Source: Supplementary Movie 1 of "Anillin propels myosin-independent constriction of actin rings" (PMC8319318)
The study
The authors use purified proteins, with no cells, to test how anillin, a non-motor actin-crosslinking protein enriched in the cytokinetic ring, affects actin filaments and their arrangements.

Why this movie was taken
It is part of the basic description of how anillin acts between two actin filaments. Long, sparsely rhodamine-labelled (dim), phalloidin-stabilised filaments of rabbit muscle actin are fixed to the coverslip by biotin and anti-biotin antibody. Short, brightly rhodamine-labelled, phalloidin-stabilised filaments, which are not fixed to the glass, are then added with 12 nM human anillin-GFP and can land from solution. Only actin fluorescence is shown (greyscale, single panel); anillin is present but not visualised. The buffer contains ATP, but no myosin is added. Imaging is by TIRF microscopy, which shows only what is close to the glass, at room temperature. The printed clock runs from 00:00 to 04:01, apparently min:s, over 484 frames (about 0.5 s apart). Scale bar 1 µm.

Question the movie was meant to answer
When anillin is present, how do the short bright filaments behave over time relative to the long dim immobilised filaments?

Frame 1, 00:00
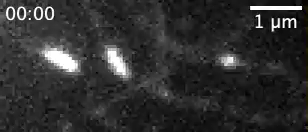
Anillin normally helps organise the cytokinetic ring by binding actin filaments and linking them together. Here that activity is isolated: long, dim actin filaments are anchored to the glass as tracks, while short, bright filaments can land from solution and be held by anillin. Phalloidin stabilises both populations, so growth or disassembly should contribute little to any change in position or length. With no myosin added, ATP has no motor to fuel, and directed movement of a short filament would need another source, such as anillin binding in the overlap. The experiment asks whether anillin bridges act as fixed staples or allow filaments to diffuse, rotate, align or slide.

At the start, two short filaments, roughly 0.7 and 0.9 µm long including optical blur, lie close to the glass at different angles. A third, fainter actin object is near the resolution limit, so it could be a very short filament or one only partly within the TIRF field. The anchored filaments appear only as faint, broken streaks, so I cannot yet say which short filaments overlap a track or are aligned with one. Anillin is not visualised, so crosslinking is inferred rather than seen, and one frame cannot distinguish a tethered filament from one briefly resting near the surface.

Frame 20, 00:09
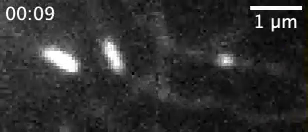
The short filaments stay close to the glass but differ in mobility, so whatever holds them is not equally rigid. The middle filament is the most changed: it keeps its length while moving about 0.15 µm, roughly along its own axis toward its upper end, mostly between 00:03 and 00:06 and again after 00:08. It also turns about 10° away from its neighbour's orientation, and the turn accompanies the slide. It swings toward the line of a faint streak beyond its upper end, so a curved track probably steers it, although loose pivoting on a few anillin bridges is not excluded.

The smallest actin object shifts one way by 00:05, then back past its start by 00:08, about 0.1–0.2 µm in each direction, along the line of a faint anchored filament. This back-and-forth looks like thermal diffusion along a track, probably while anillin links bind and release. The longer filament barely moves, perhaps because a longer overlap holds more crosslinkers. Nine seconds is too short to call any of this directed.

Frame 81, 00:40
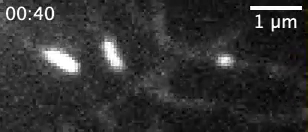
The short filaments remain held near the glass, and the two mobile ones wander with little net gain, which fits anillin links that tether a filament yet let it diffuse along its partner. The middle filament slides about 0.15 µm lengthwise toward its upper end by 00:25, wavers, reaches its furthest point near 00:33, then backs up to lie within about 0.05 µm of where it began this interval. After 00:15 its length and angle hold almost constant, and it lies in line with the faint streak beyond its upper end. A track therefore probably lies beneath and confines its motion to one axis.

The smallest filament likewise shifts about 0.1 µm or less each way along its faint track. Reversals without net travel favour thermal motion, with anillin bonds probably exchanging, over a sustained directional pull. The longest filament again barely moves. More anillin bridges could explain this, but so could non-specific sticking to the glass.

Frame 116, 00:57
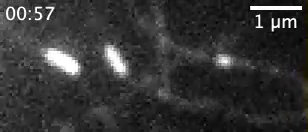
The short filaments still move along confined paths, as expected if anillin links hold them to tracks without locking them. The middle filament hovers in place until about 00:51, then slips roughly 0.15 µm lengthwise toward its lower end, mostly after 00:54. It keeps its length and turns about 6° back toward its neighbour's angle as it slips. Turning and sliding go together, as they did on the way up, so it is probably following a curved track rather than swinging freely on its links. Pausing and then slipping could reflect several anillin bonds releasing close together, though a thermal excursion would look the same.

The smallest filament makes a clearer round trip, about 0.15 µm out by 00:46 and back by 00:51. By 00:57 a faint filament is visible on both sides of it, along the line it has been travelling, which strengthens the case for one-dimensional diffusion on a track. The longest filament stays put, but a faint streak in line with its far end, clearest around 00:51, suggests it too lies on a track, so glass sticking is not needed to explain its alignment. No filament shows sustained directed movement yet.

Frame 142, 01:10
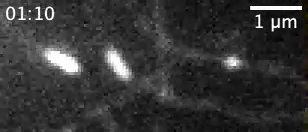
The two mobile short filaments keep diffusing while attached, and both end this interval further along their lines of travel. The smallest drifts back slightly until about 01:05, then jumps roughly 0.2 µm away from the other two within about two seconds, pauses, and edges outward again by nearly 0.1 µm at 01:09–01:10. It follows the slight slope of the faint filament it sits on. The quick jump suggests that most of its few anillin links were open together for a moment, while at least one, or rapid rebinding, kept it on the track.

The middle filament first backs up a few hundredths of a micron, then slips about 0.1 µm toward its lower end, continuing the slip seen before 00:57 and turning a few degrees further with it. A faint filament lies just beyond that end, so the track may extend that way, though they do not visibly join. Continued motion in one direction could hint at a bias, such as anillin links favouring greater overlap, but so short a run is also expected from diffusion. The longest filament remains in place, with a faint streak again in line with its far end.

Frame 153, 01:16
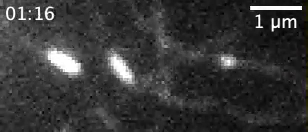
The two mobile filaments now behave differently while both stay attached, so no single pull moves them together. The smallest advances a few hundredths of a micron further until about 01:11, then retreats in small shifts, ending roughly 0.15 µm from that turning point. It keeps to its faint track throughout. This reversal undoes much of its previous run and favours thermal diffusion, probably with anillin links rebinding as it moves.

The middle filament slips toward its lower end by 01:12, pauses or backs up slightly, then slips again near 01:16, about 0.1 µm in all. Its length and angle hold. Faint actin now nearly bridges the gap between that end and the filament beyond, making a track along this path more likely. This is its third successive net move that way, so a bias toward greater overlap becomes more plausible, but I cannot see whether overlap is increasing, and diffusion could still produce such a run.

The longest filament shifts only about 0.05 µm at the end, too little to interpret.

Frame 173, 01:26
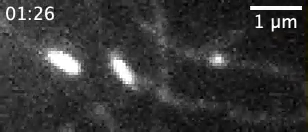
The smallest filament keeps sliding while attached, and its earlier outward run is now more than undone. It retreats about 0.2 µm along its faint track toward the other two filaments, mostly between 01:17 and 01:21, then creeps more slowly with a slight hesitation. Because faint actin lies on both sides of it, this filament probably already overlaps its track along its full length. Sliding would then create no new anillin bridges, so a random walk is expected. A free filament this short would diffuse far faster, which fits drag from anillin bonds that release and rebind.

The middle filament jitters in place, then slips about 0.05 µm further toward its lower end by 01:26, bringing that end up to a faint filament that runs oblique to it. That filament is probably a separate, crossing one, so it says little about whether the middle filament's own track continues. If its upper part overhangs that track, this slow drift could be increasing overlap, but one small step cannot distinguish this from diffusion. The longest filament slips back about 0.05 µm and forward again with no net movement, so it too is held without being locked.

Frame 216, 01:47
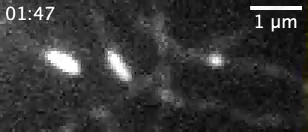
The middle filament reverses its earlier slips toward its lower end, which weakens the idea that anillin was pulling it toward greater overlap. It backs up about 0.1 µm along its own axis: it wavers by a few hundredths of a micron until about 01:43, then covers most of the distance between 01:44 and 01:46, with no clear change in length. A faint filament intermittently continues beyond its upper end, visible at 01:37 and again at 01:47. An overhang at this end is therefore less likely. If the track runs past both ends, sliding adds no new anillin bridges, and a random walk is expected.

The smallest filament makes another round trip, moving out about 0.1 µm by 01:37 and back by 01:40, still on its track. Anillin links are probably rebinding fast enough to hold both filaments while letting them diffuse. The longest filament also slides, about 0.05 µm toward its lower end by 01:31 and back in two steps by 01:44. Neighbouring anchored actin shifts by less than 0.02 µm, so this is real motion, only smaller than that of its shorter neighbours.

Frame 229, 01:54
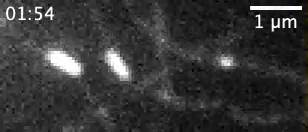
The smallest filament makes a fairly steady run along its track, showing that its anillin links still let it travel without releasing it. It moves about 0.2 µm away from the other two filaments by a series of small advances, with no clear reversal, and descends slightly along the slope of the faint actin visible on either side. A run this consistent could look like a pull, but it has made outward runs of similar size before and then reversed, and with no motor present a random walk remains the simpler explanation. Movement in small steps, rather than one jump, suggests that only some anillin bonds release at a time while others keep hold.

The middle filament slips a few hundredths of a micron toward its lower end by 01:49, then slightly more than undoes this by 01:54. That adds no support for steady growth of overlap. The longest filament remains essentially fixed, so the smallest filament's run is not stage drift.

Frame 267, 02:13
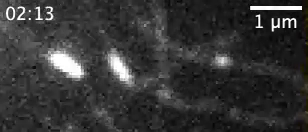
The longest filament makes its largest quick slip so far, so its attachment resists motion without locking it. It slips about 0.05 µm back along its axis by 02:06, then about 0.1 µm the other way, toward its lower end, by 02:13, with no clear change in length. The smallest filament moves oppositely in those last seconds, so stage drift cannot explain both. Anillin bridges along the longest filament's overlap probably still exchange, but with more of them sharing the load, shifts are smaller. In other purified-protein work, single anillin particles stayed on actin for a median of about 10 s and diffused along it (PMC12402178), so links could loosen or shift within an interval like this one.

The smallest filament goes about 0.1 µm further out by 01:57, then turns and drifts back about 0.15 µm along its track by 02:13, ending its previous steady run as diffusion would. The middle filament hovers, then slips under 0.1 µm toward its lower end. None of the three detaches, so anillin seems to keep them bound while allowing each to wander independently.

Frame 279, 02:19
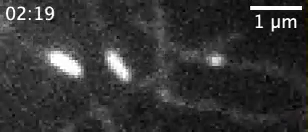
The smallest filament keeps drifting back along its track toward the other two, continuing the inward move that ended its earlier outward run. It covers about 0.12 µm: a quick shift between 02:14 and 02:15, a near-pause with a slight reversal until 02:17, then a smaller advance. Faint actin on both sides, clearest around 02:16–02:18, shows track still available each way, so anillin links can probably release and rebind without the filament reaching an end.

The middle filament backs up only about 0.05 µm toward its upper end, undoing part of its last slip, while the longest moves even less. Shifts this small could include some drift, but the anchored actin barely moves, so drift cannot account for the smallest filament's travel.

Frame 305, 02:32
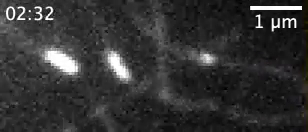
The longest filament slides again while the middle one stays still, so overlap length alone does not decide which filament moves at a given moment. The longest slips about 0.08 µm toward its upper end, mostly by 02:25, then holds, roughly undoing its slip of 02:06–02:13. A faint streak continues in line beyond that upper end, clearest around 02:25–02:27, so track probably extends there and the filament can slide without losing anillin bridges. The middle filament and anchored actin barely move, which rules out stage drift.

The smallest filament travels further inward along its track, about 0.15 µm in two shifts: one around 02:22–02:25 and one after 02:30, with a pause between. Pauses and slips could mean that several anillin links hold until enough release together, though a random walk also looks uneven. An anchored filament that has been present from the start runs obliquely toward its track just ahead and probably crosses it, yet the short filament keeps to its original line. Its inward run now spans earlier intervals, but its previous runs all reversed, so I still favour diffusion.

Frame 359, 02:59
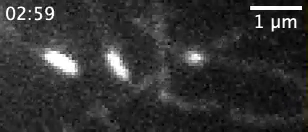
The smallest filament goes back and forth before travelling further inward along its track, so its anillin links still permit both directions. It shifts about 0.05–0.1 µm inward, outward and inward again up to 02:45, barely moves until 02:50, then covers nearly 0.2 µm inward by 02:59.

That last run brings it onto the near side of a stationary faint patch of anchored actin, where an oblique filament meets and probably crosses the track. It enters without detaching or turning onto the other filament. Its inward travel since about 01:57 now totals roughly 0.7 µm. Although long, a run of this size is not surprising for a filament diffusing as fast as this one did before 01:57, about 0.0009 µm²/s, so no pull is needed. Extra actin at the crossing could still offer more anillin sites and favour that direction.

The other two filaments shift less than about 0.05 µm, and the anchored actin stays put, ruling out drift for the smallest.

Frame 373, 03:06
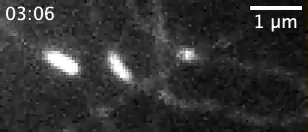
The smallest filament moves fully onto the crossing, reaching the brightest part of the faint anchored actin there. It holds nearly still until about 03:01, then moves roughly 0.2 µm by 03:06, mostly before 03:05, rising slightly along its established slope. It still overlaps the place where the oblique filament meets its track, so it may now have two anchored filaments within reach of its anillin links. Whether it will be retained there cannot be judged from a few seconds.

Its inward travel since 01:57 now approaches 0.9 µm, with small reversals on the way. A random walk with anillin links releasing and rebinding still explains this, but a weak bias, for instance toward the richer actin at the crossing, is not excluded. Faint actin continues ahead toward a steep filament about 0.5 µm away, so the track probably does not end here.

The middle filament slips about 0.05 µm toward its lower end while the longest barely moves; neither follows the smallest, so they again wander independently.

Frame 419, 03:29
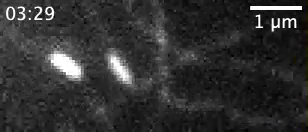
The smallest filament's bright signal is lost abruptly, most likely because its last anillin links let go and it diffused out of the TIRF field. It has spent the interval on the faint patch where the oblique filament meets its track: it shifts under 0.1 µm outward by about 03:10, then wanders within about 0.1 µm. It is still bright at 03:28 and gone in the next frame, about half a second later, leaving only a faint patch, probably the anchored actin beneath it. Such a short overlap can hold few anillin bridges, so a chance moment with all of them open is more likely here than on the longer filaments. Breakage or fast bleaching is possible, but bleaching many dyes would give gradual dimming, and the signal had declined only slowly until then. Its run thus ends in a pause on this patch. Extra anillin sites there could have slowed it, but a pause this long is also within the range of its random wandering.

The longest filament slips about 0.1 µm toward its lower end, mostly between 03:17 and 03:21, and tilts about 5°. The middle one makes a smaller excursion that way by 03:21 and partly returns. Both stay bound, so anillin attachment is long-lived but not permanent.

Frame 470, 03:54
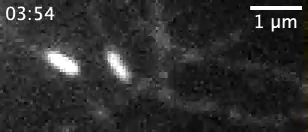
The two remaining short filaments stay held and keep making small lengthwise slips, while the smallest does not return. The faint patch left at its last position neither moves nor fades clearly, and it was already there in the opening minutes, before the smallest filament reached it. It is therefore anchored actin rather than a dimmed short filament. This fits detachment, although a filament that lost all its dye at once would look the same.

The longest filament holds until about 03:37, slips roughly 0.05 µm toward its upper end by 03:42, backs up slightly near 03:50, then moves further, for about 0.08 µm in all. This largely undoes its slip at 03:17–03:21, and its tilt returns with it. The middle filament slips a few hundredths of a micron toward its lower end by 03:33, reverses by nearly 0.1 µm by 03:42, then hovers. The anchored actin stays put, so drift does not explain these shifts. Each filament keeps its length and nearly its angle, as expected if anillin links exchange a few at a time while others keep it aligned and attached.

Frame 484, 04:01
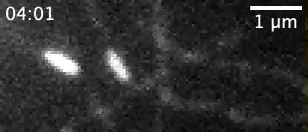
The two remaining short filaments stay attached and almost stationary. The middle one does not move measurably, and the longest creeps only about 0.03 µm toward its upper end, so this is close to a pause. Faint actin intermittently extends in line beyond the longest filament's upper end, clearest around 03:55–04:00, which again fits a track continuing past it. The smallest filament does not return.

Over four minutes, the short filaments slid mainly along their own lines, paused and reversed independently, and one was lost. That is what I would expect if anillin acts as a set of exchanging links, strong enough together to hold a filament but loose enough to let it diffuse. Links that themselves diffuse along actin could give the same result; anillin particles do so on single actin filaments in other work (PMC12402178). No run proved to be sustained directed sliding, although the smallest filament's inward run of about 0.9 µm leaves a weak bias possible. Overlap lengths cannot be measured here, and without an anillin-free comparison or the GFP signal, anillin's role in the holding remains inferred.

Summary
Anillin can link actin filaments. Here, short filaments were held beside long anchored ones, probably by anillin bonds that release and rebind individually or shift along the actin, so a filament can stay attached while thermal motion slides it. Phalloidin limits growth and disassembly, and no motor was added.

The smallest filament moved back and forth by 0.1–0.2 µm along a faint track until about 01:54, including one jump of about 0.2 µm within two seconds near 01:06. After turning near 01:57 it travelled roughly 0.9 µm inward by 03:06, with pauses and small reversals, onto a place where another anchored filament meets its track. It hovered there until its signal was lost within one frame at 03:29, most likely through detachment. The middle filament ranged over about 0.5 µm and the longest over about 0.15 µm; both reversed and ended within about 0.1 µm of where they began. The middle filament's angle changed by about 15° in step with its position, so it was probably following a curved track rather than pivoting. Anchored actin shifted only about 0.05 µm, slowly, over the whole movie, so drift cannot explain the larger or faster movements.

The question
The movie answers this partly. Short filaments remain associated with what appear to be anchored tracks and slide along them in both directions, resembling one-dimensional diffusion. The smallest shows this best: it lies further out at 01:10, slightly inward at 01:54, and far inward at 02:59, still along its line. By 04:01 only faint actin remains there, and that actin was present from the start. The other two look almost unchanged at 04:01, although the middle one lay about 0.3 µm toward its upper end at 00:33 and about 0.2 µm toward its lower end near 01:26. Faint anchored actin continues in line with the longer two, most clearly beyond their upper ends, which supports tracks beneath them. I saw no proven directed sliding: the smallest filament's long run is somewhat straighter than most, but random walks with similar steps produce runs as long in more than a third of simulations and as straight in about one in eight. Overlaps cannot be measured, and without an anillin-free control in this assay or the GFP signal, anillin's role is inferred.

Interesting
1. Mobility falls with length. Approximate diffusion coefficients over ten seconds are 0.0008 µm²/s for the smallest filament, 0.0002 for the middle and below 0.0001 for the longest. More bridges in a longer overlap could raise drag. Confidence is low to moderate with three filaments, because glass sticking or different tracks could contribute. Diffusion coefficients should be measured across many overlap lengths and anillin-GFP amounts.

2. The smallest filament disappears in about half a second, after more than three minutes of only slow dimming. All its few bridges may have opened together. Detachment is likely, but breakage or sudden dye loss is possible. Dwell times against length, anillin concentration and laser power would separate these.

3. The long inward run ends in a pause of about 20 seconds on the patch where an oblique filament meets the track, and the filament is lost from there. Anillin prefers actin bundles to single filaments in other work (PMC12402178), so extra anillin at the crossing could have slowed it. Confidence is low, because its wandering there was only at the quieter end of its usual range. In the same work, actin filaments only partly overlapping a microtubule slid until overlap was greatest, a bias not expected for a filament already fully overlapping its track. Displacement statistics at built crossings, and along partial versus full overlaps, would test both ideas.

